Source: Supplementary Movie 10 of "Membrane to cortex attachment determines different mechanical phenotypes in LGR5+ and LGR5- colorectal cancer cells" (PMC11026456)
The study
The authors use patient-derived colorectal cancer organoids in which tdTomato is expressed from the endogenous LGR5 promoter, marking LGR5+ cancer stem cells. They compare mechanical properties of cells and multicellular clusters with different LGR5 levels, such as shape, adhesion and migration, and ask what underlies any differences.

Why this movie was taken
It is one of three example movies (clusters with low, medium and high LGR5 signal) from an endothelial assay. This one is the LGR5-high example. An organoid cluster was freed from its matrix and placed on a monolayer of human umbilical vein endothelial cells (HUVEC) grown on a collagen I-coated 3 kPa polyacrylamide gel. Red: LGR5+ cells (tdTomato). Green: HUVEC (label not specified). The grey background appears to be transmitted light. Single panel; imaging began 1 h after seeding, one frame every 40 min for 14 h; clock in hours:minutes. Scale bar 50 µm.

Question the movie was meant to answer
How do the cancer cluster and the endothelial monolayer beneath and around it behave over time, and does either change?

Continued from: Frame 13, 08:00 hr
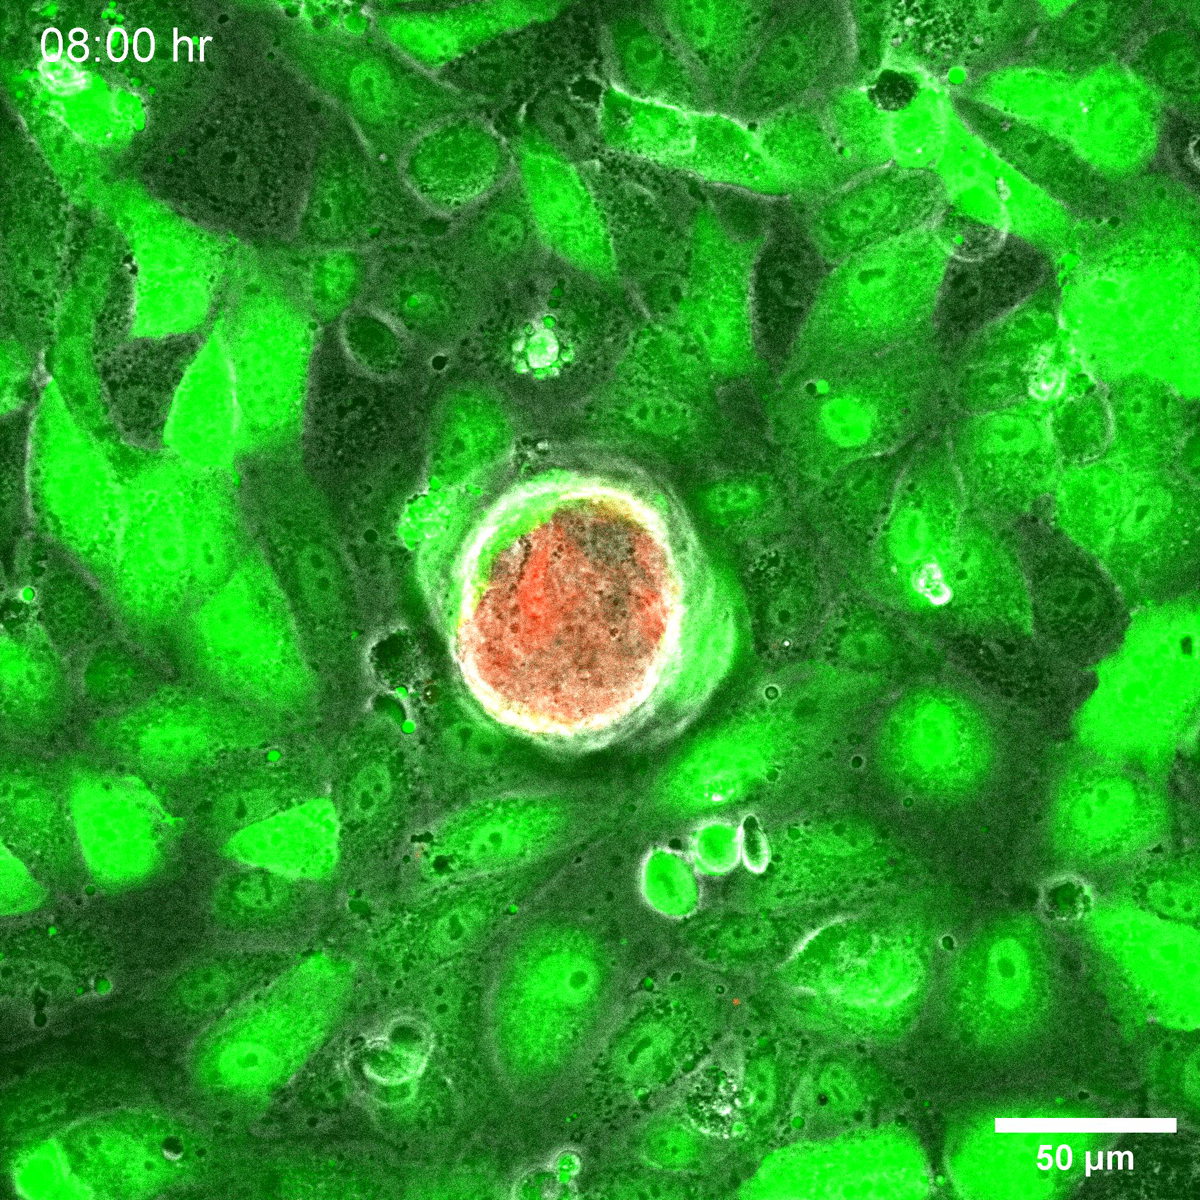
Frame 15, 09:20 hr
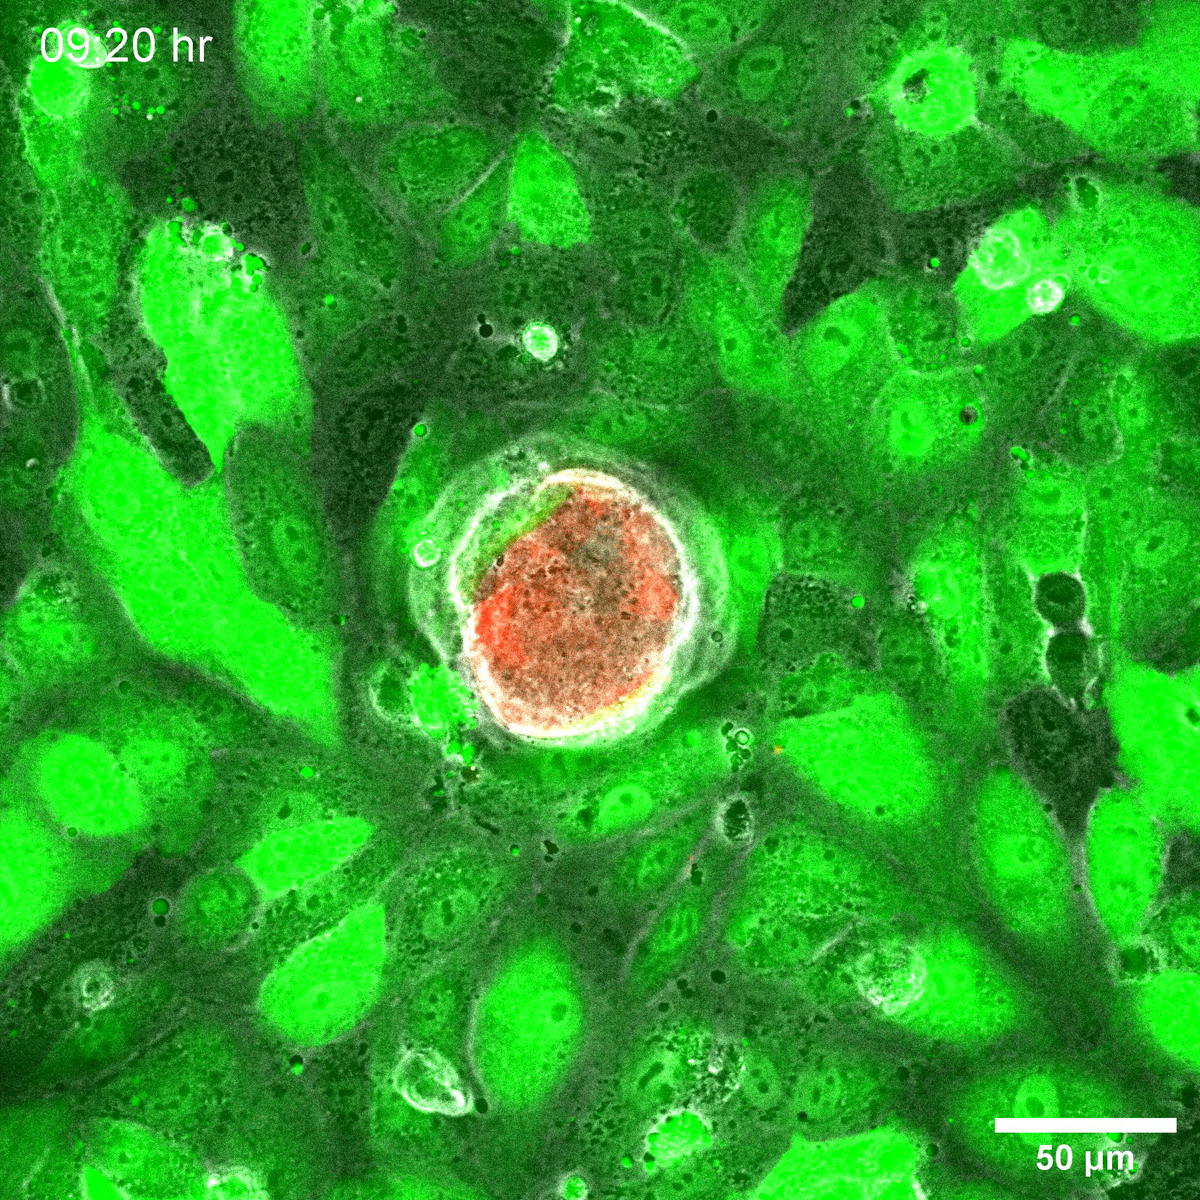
The cluster resumes its slow advance into the sheet without losing cohesion. The opening in the HUVEC beneath it grows from about 55 to 59 µm across, while the outer contour barely widens. tdTomato becomes strongest in patches near opposite edges, suggesting continued internal rearrangement as more cells reach the base. A crescent of labelled endothelium still lies under one side of the overhang, bounding the opening there. The labelled bulge on the other flank persists at 08:40, then is gone by 09:20, leaving a pale, layered rim, so any piling up of HUVEC there was transient. The rim could be thin cell edges or phase halo, and no LGR5+ cell extends through it. A lumpy HUVEC now abuts the cluster beside debris, and the surrounding sheet still reaches the cluster's edge.

The endothelium appears to be renewing itself as well as moving. The two rounded HUVEC have disappeared by 08:40, and small, flat labelled cells occupy their place, favouring daughters that respread over detachment. Farther away, a weakly labelled cell, flat at 08:40, becomes two rounded, haloed bodies joined at a waist by 09:20, each with a dark bar, probably cytokinesis. Blebs on another HUVEC and compacting fragments suggest that cell death continues alongside division. Neither division nor movement of neighbours refills the space under the tumour.

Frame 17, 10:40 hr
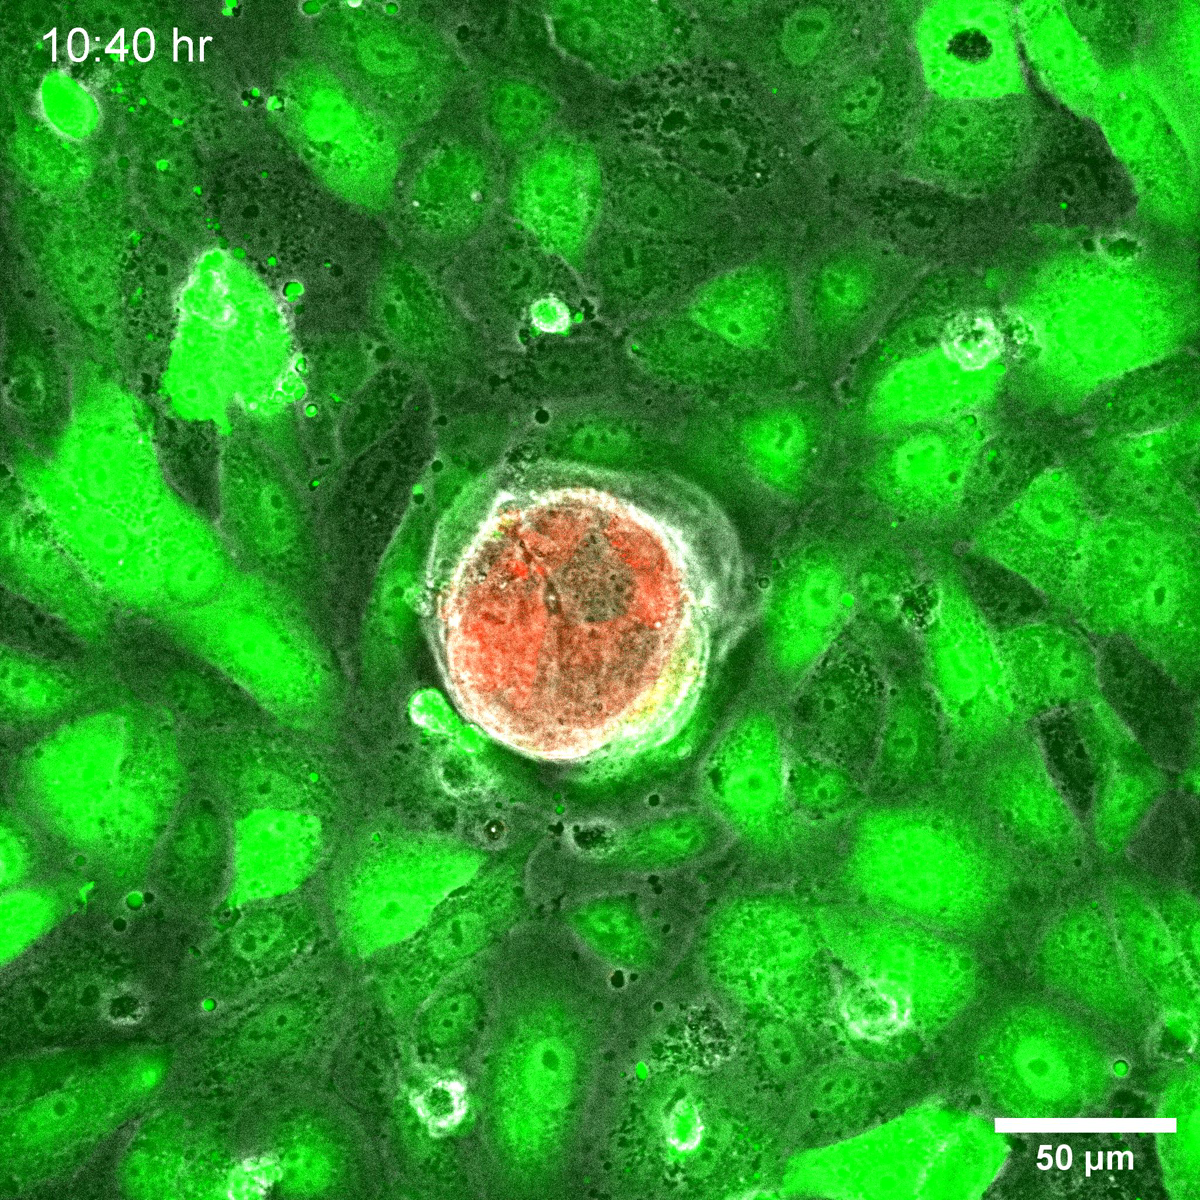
The cluster widens its breach as a cohesive mass. The HUVEC-free opening beneath it grows from about 59 to 66 µm across, its fastest gain in area for several hours, and the LGR5+ cells filling it broaden from about 61 by 74 to 74 by 75 µm. The outer skirt shifts toward one side without much widening, so tumour cells are still gaining ground mainly beneath their own overhang. A seam sharpens inside, beside a persistent tdTomato-poor patch that may be an LGR5-low cell or a lumen. HUVEC label is absent from that patch too, so it is not endothelium showing through. No LGR5+ cell crosses the skirt.

The crescent of labelled endothelium under one side of the rim fades as the opening expands into it, while label remains along the opposite margin. The lumpy HUVEC at the edge breaks into compact bodies, probably apoptosis, so death at the margin may help make room, though one cell is weak evidence and HUVEC far from the tumour also die. Its neighbours leave no uncovered border outside the cluster.

Cytokinesis is now well supported: by 10:00 the two rounded bodies have become flat, weakly labelled cells, which separate further by 10:40. Another HUVEC shows two dark bars at 10:00, probably separated chromosomes. Meanwhile, a strongly labelled cell shrinks and blebs, so renewal and loss continue together.

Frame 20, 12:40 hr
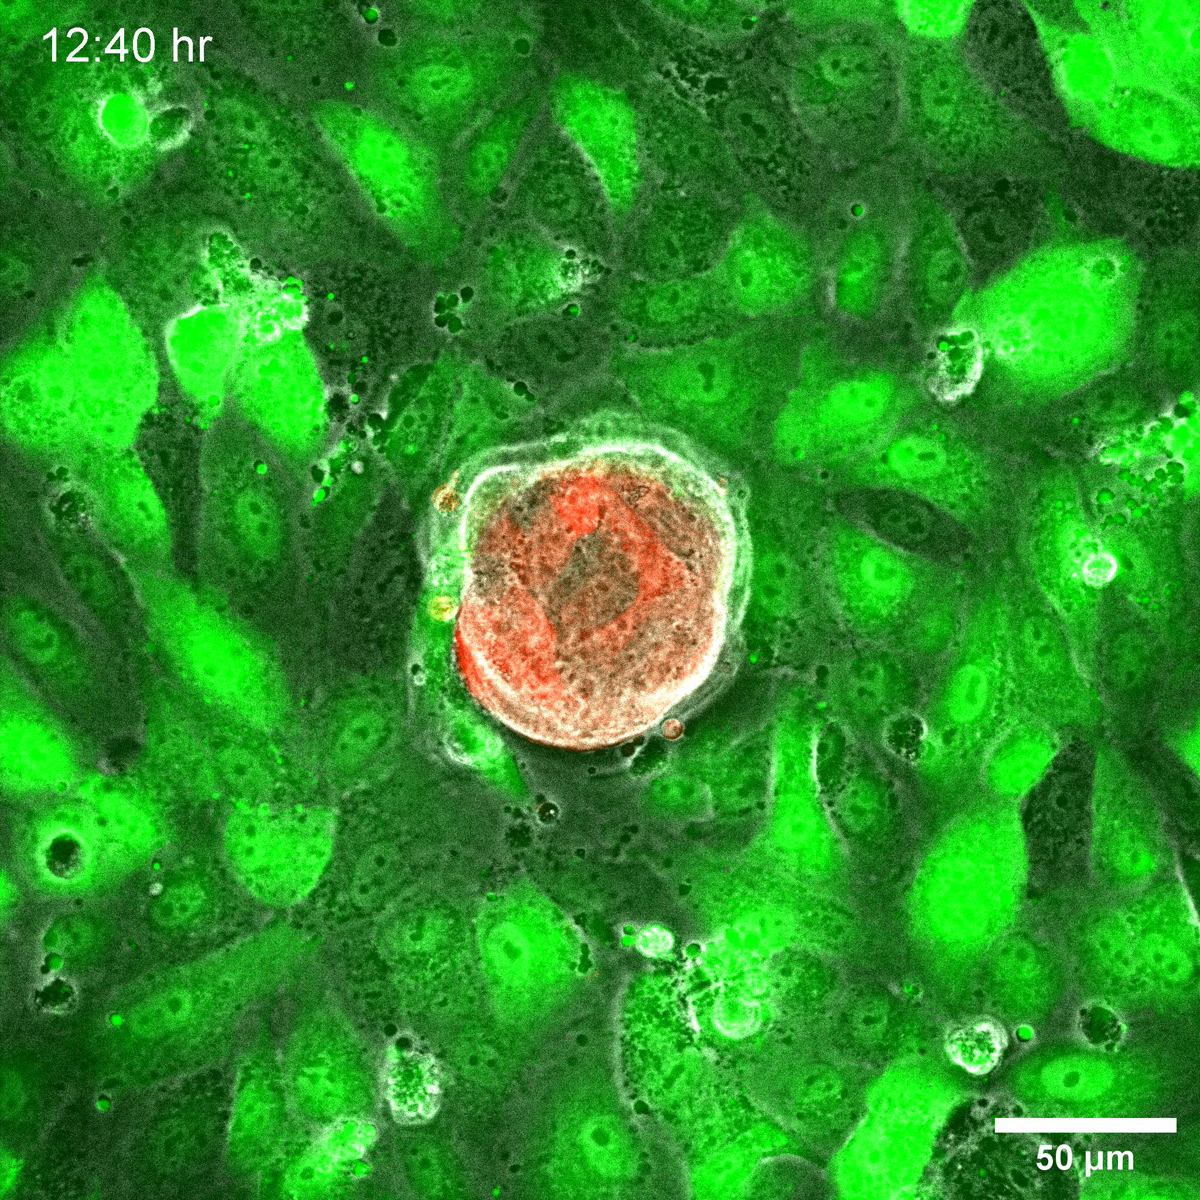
The cluster pushes its base outward, and the breach in the endothelium grows with it. The HUVEC-free opening is unchanged at 11:20, then widens to about 71 µm at 12:00 and 76 µm at 12:40. LGR5+ cells fill it, broadening from about 74 by 75 to 83 by 82 µm, and the tumour body now occupies much of the former skirt, so very little endothelium can remain underneath. Spreading is still collective: the rim stays rounded and bright, not drawn out into a thin edge. On one flank, a sharp tdTomato crescent lies just outside the bright rim by 12:40; it could be a cell starting to spread or one overhanging the sheet. The tdTomato-poor patch persists near the centre, framed by brighter cells, which makes a passing focus effect less likely but does not separate an LGR5-low cell from a lumen.

Small, round tdTomato-bearing bodies appear at the edge from 11:20. They are at most about 7 µm wide, so they are probably blebs or shed fragments rather than emigrating cells.

HUVEC now border the cluster instead of underlying it, with label still reaching beneath the rim along its upper margin. The dying HUVEC beside the cluster is replaced by an elongated cell, so the border stays covered. Farther away, strongly labelled HUVEC break into vesicles, probably apoptosis, while neighbours keep the rest of the sheet largely continuous.

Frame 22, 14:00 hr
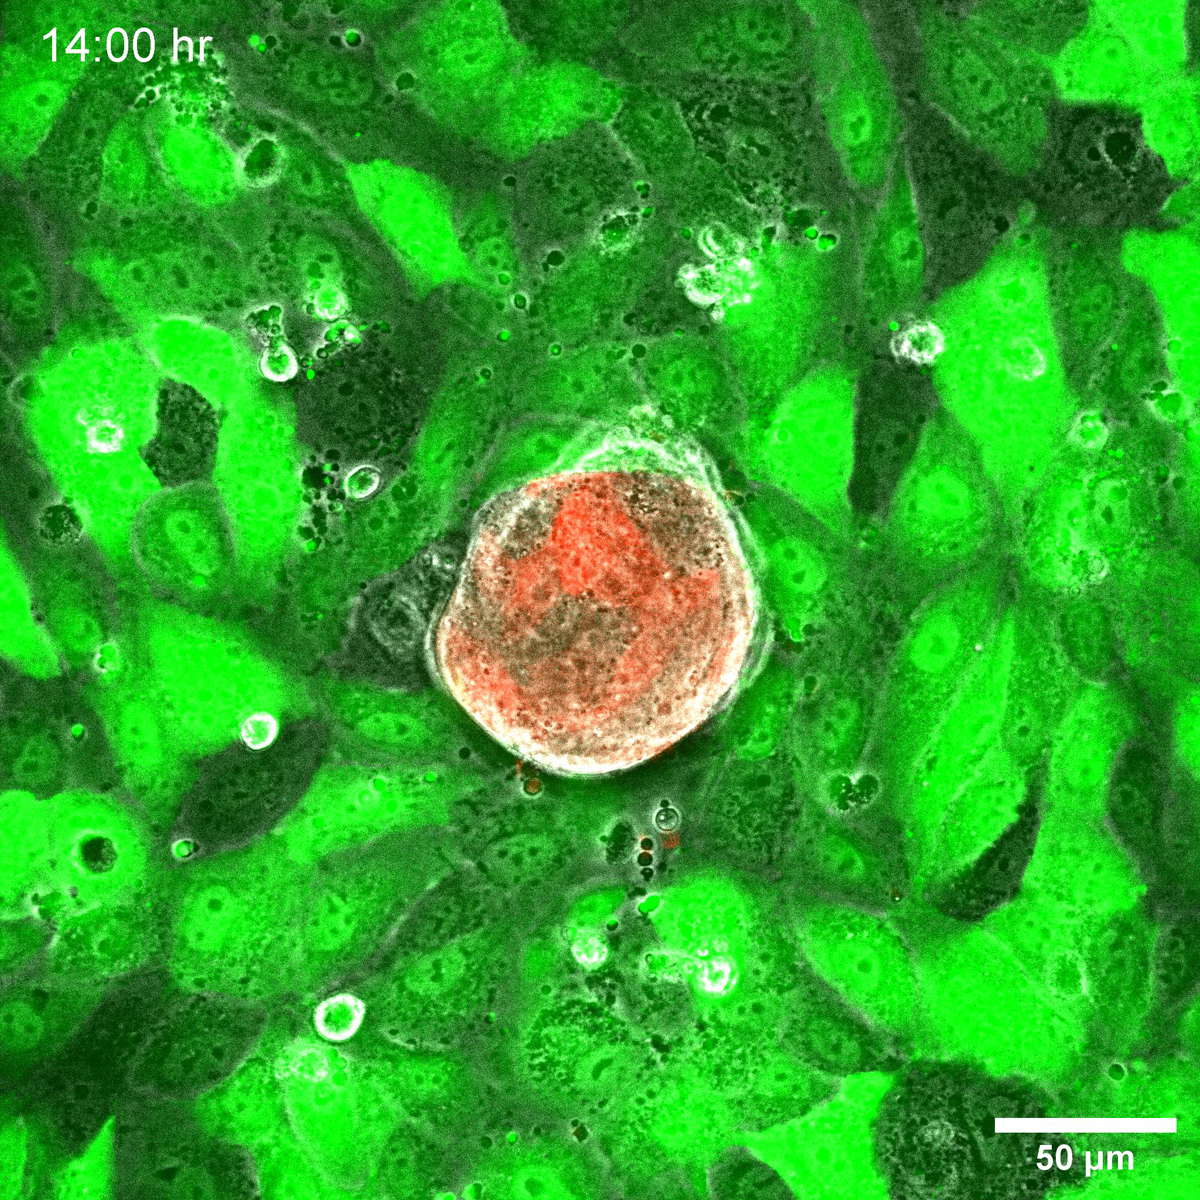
The cluster ends the movie embedded in the endothelial sheet as a cohesive mass. The HUVEC-free opening it occupies has widened from about 76 to 83 µm, all of that by 13:20, and then holds. It is now nearly as wide as the LGR5+ body, about 88 µm, so almost the whole tumour base has replaced endothelium. The skirt remains mainly on the upper flank, where HUVEC label still reaches the rim, and the outer contour grows only slightly, to nearly 100 µm. No LGR5+ cell migrates away. The tdTomato crescent persists at 13:20 but has merged into the rim by 14:00, so it was not the start of an escape. The central tdTomato-poor patch changes shape and others appear, favouring rearranging LGR5-low cells over a fixed lumen. Small tdTomato-bearing bodies below the cluster still look like shed fragments.

Outside this opening the endothelium stays largely continuous. A labelled HUVEC against the left flank narrows to a spindle at 13:20 and is gone by 14:00, where a dark, textured patch about 30 µm wide touches the cluster. A dark elongated cell and a rounded, unlabelled body lay beside that spot at 13:20, and the patch contains an oval like a nucleus, so it is a cell rather than bare substrate: probably a weakly labelled HUVEC, possibly an LGR5-low tumour cell.

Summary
HUVEC form a living barrier on collagen I, presumably through VE-cadherin junctions and integrins. A tumour cluster must adhere to it and open it, while its own cohesion resists spreading. At 00:00 the cluster is a tall dome about 55 µm wide inside a pale skirt about 79 µm wide, with labelled HUVEC still beneath most of it. By 02:00 a patch about 20 µm wide under its centre has lost HUVEC label and holds the brightest LGR5+ signal. This opening widens to about 38 µm at 04:40 and 53 µm at 06:40, pauses until about 08:00, then reaches 66 µm at 10:40 and 83 µm from 13:20. Tumour cells fill it throughout. The outer contour grows much less, to nearly 100 µm, so the cluster spreads mainly at its base, beneath its own overhang. No LGR5+ cell leaves; only small fragments collect outside, from 11:20. The surrounding HUVEC exchange neighbours, die and probably divide, keeping the rest of the sheet largely continuous.

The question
Both change. The cluster stays cohesive but settles into the sheet and broadens, and the endothelium beneath it opens: label seen there at 00:00 is gone from a growing, sharply bounded area (compare 02:00, 06:40, 10:40 and 14:00). The sheet stays in focus and its label was visible through the cluster at first, so neither refocusing nor shading explains the loss. Around the cluster HUVEC still abut it; the dark patch on its left flank at 14:00 is a weakly labelled HUVEC or LGR5-low cell. In the companion movies, the LGR5-medium cluster shows no such opening until about 08:00, and it reaches only about 45 µm at 14:00. The LGR5-low cluster makes no lasting opening, glides over the sheet and leaves the field after 08:40. This fits stronger attachment and earlier breaching at higher LGR5, but with one cluster per class it cannot prove that LGR5 level is the cause. The movie does not show height, junctions or how HUVEC are removed.

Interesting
First, the tumour breaches the sheet from a small central foothold that widens, with no dispersing cells. HUVEC could be pushed aside, as spheroids do to mesothelium (PMC12110144), or lost by death. I am confident of the opening, less of its mechanism. Side-view stacks with VE-cadherin and a death marker would separate these, and integrin blockade or myosin inhibition would test what drives it.

Second, this LGR5-high cluster is internally patchy. A tdTomato-poor area persists from 10:00, and several are present at 14:00. They could be LGR5-low cells moving among LGR5+ cells, or lumens. Confidence in the patchiness is high, in its cause low. Nuclear and apical markers would tell.

Third, the base advances in steps, with a pause around 07:20–08:00 while the internal pattern changes. Cells may need to repack before the front moves on, or more cells may arrive by growth. Confidence is low, because one cluster was followed. Tracking labelled nuclei through depth would test it.

